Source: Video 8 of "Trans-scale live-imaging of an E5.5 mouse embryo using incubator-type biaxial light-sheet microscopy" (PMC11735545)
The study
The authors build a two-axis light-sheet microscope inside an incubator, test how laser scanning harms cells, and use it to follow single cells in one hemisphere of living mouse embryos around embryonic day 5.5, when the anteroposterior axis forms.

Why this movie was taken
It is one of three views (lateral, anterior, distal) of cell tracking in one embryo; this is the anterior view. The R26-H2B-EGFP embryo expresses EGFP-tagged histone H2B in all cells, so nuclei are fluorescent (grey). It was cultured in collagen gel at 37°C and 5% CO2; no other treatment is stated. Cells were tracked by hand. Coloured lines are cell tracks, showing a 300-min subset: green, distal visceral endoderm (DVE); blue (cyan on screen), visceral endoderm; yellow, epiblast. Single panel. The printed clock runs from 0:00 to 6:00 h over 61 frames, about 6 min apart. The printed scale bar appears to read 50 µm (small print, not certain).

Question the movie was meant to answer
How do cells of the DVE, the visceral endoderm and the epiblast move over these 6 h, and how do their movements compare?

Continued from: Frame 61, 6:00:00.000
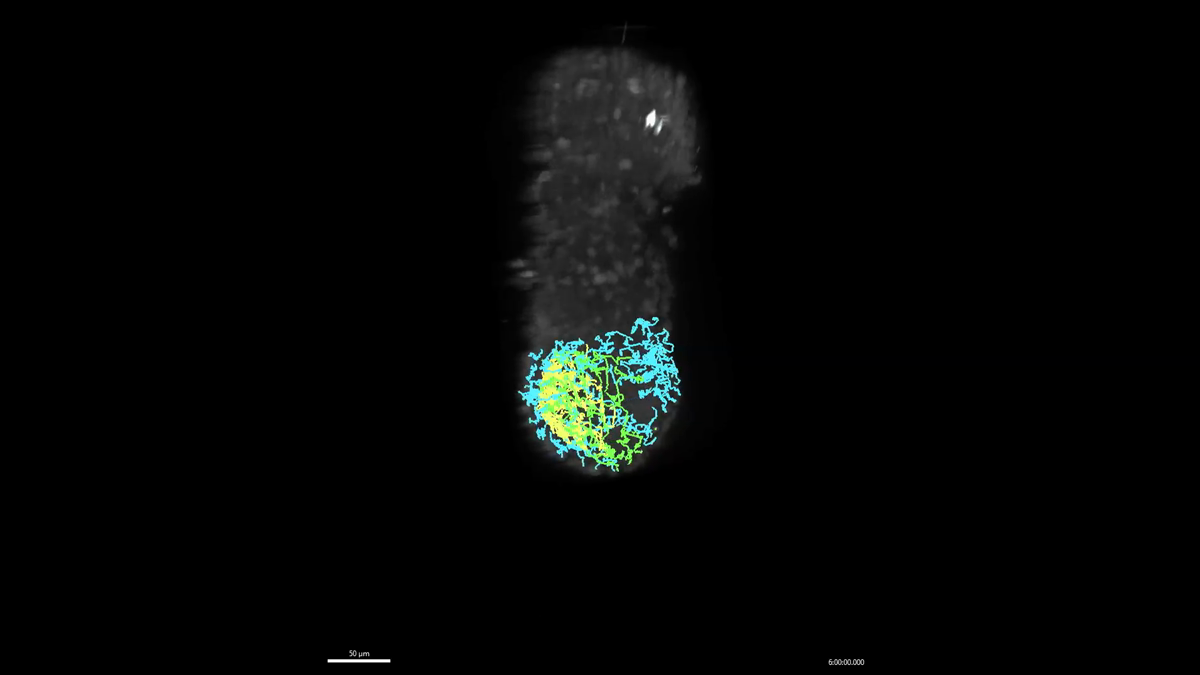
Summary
The E5.5 egg cylinder sets up its anteroposterior axis by moving DVE cells from the distal tip up one side within the visceral endoderm. In other work, these cells carry Nodal and Wnt antagonists, so their arrival marks anterior; H2B-EGFP shows only nuclei here.

By 0:48 a few DVE cells had begun to move proximally while the visceral endoderm around them shifted distally with the tip. By 1:36 several had climbed about 25–30 µm in nearly parallel paths, and they gained another 10–14 µm by 2:24. The front slowed to about 5 µm by 3:12, largely stopped by 4:00 with one track turning sideways, and held its position to 6:00. Rear cells look tangled at the tip here, but the lateral and distal views of the same embryo (Videos 7 and 9) show them crossing toward anterior until about 4:48. After the early shift, flanking visceral endoderm moved short distances in varied directions, while epiblast nuclei moved within their territory. Meanwhile the embryo grew longer distally and wider around the epiblast, so tissue growth probably contributes to some tracks.

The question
Partly answered. Only the DVE shows a shared proximal climb, then a stop of its front with some lateral turning (compare 1:36, 3:12 and 4:48). Visceral endoderm moves distally as a group at first, much as far as the tip descends, then locally. Epiblast nuclei travel long paths with little net advance. INM-like movement, known at this stage (PMC3704669), may contribute, but long proximodistal segments on the side wall are not apicobasal and fit division or tissue shift better.

The limits are that this projection hides depth and foreshortens movement over the tip, tracks are not visibly corrected for growth or rotation, and epiblast was tracked mainly in one half. From 5:00 the 300-min window erases early history, so 6:00 cannot be read as total displacement. Neither neighbour exchange nor the cause of DVE arrest is shown.

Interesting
1. The nuclei at the DVE front stop roughly 15–20 µm short of the embryonic–extraembryonic boundary, leaving room for perhaps one or two endoderm cells. In other work, endoderm over the extraembryonic ectoderm does not exchange neighbours and acts as a barrier, and endoderm ahead of the AVE is squashed against it and deflected sideways (PMC3042994). Confidence is moderate for the stop, low for the cause here. Test with Cer1 and membrane reporters, and ablate endoderm ahead.

2. The embryonic region widens from about 98 to 130 µm, roughly half of it by 1:36, and the tip descends roughly 20 µm. Epiblast growth may stretch the endoderm and carry flank cells outward; rotation or release from constraint in the gel could contribute. Confidence is fairly high for the widening, low for the cause. Test by measuring 3D volume and subtracting tissue flow, with and without proliferation inhibitors.

3. Rear DVE cells keep advancing for up to about 1 h after the front has stopped (4:00 to 4:48, seen in Video 7). The population should then become more compact or spread sideways, and the front's lateral turn could be partly a push from behind. Confidence is moderate for the late advance, low for the push. Test by measuring cell areas with a membrane reporter, or by ablating rear cells during 2:24–4:00 and asking whether the front still spreads.

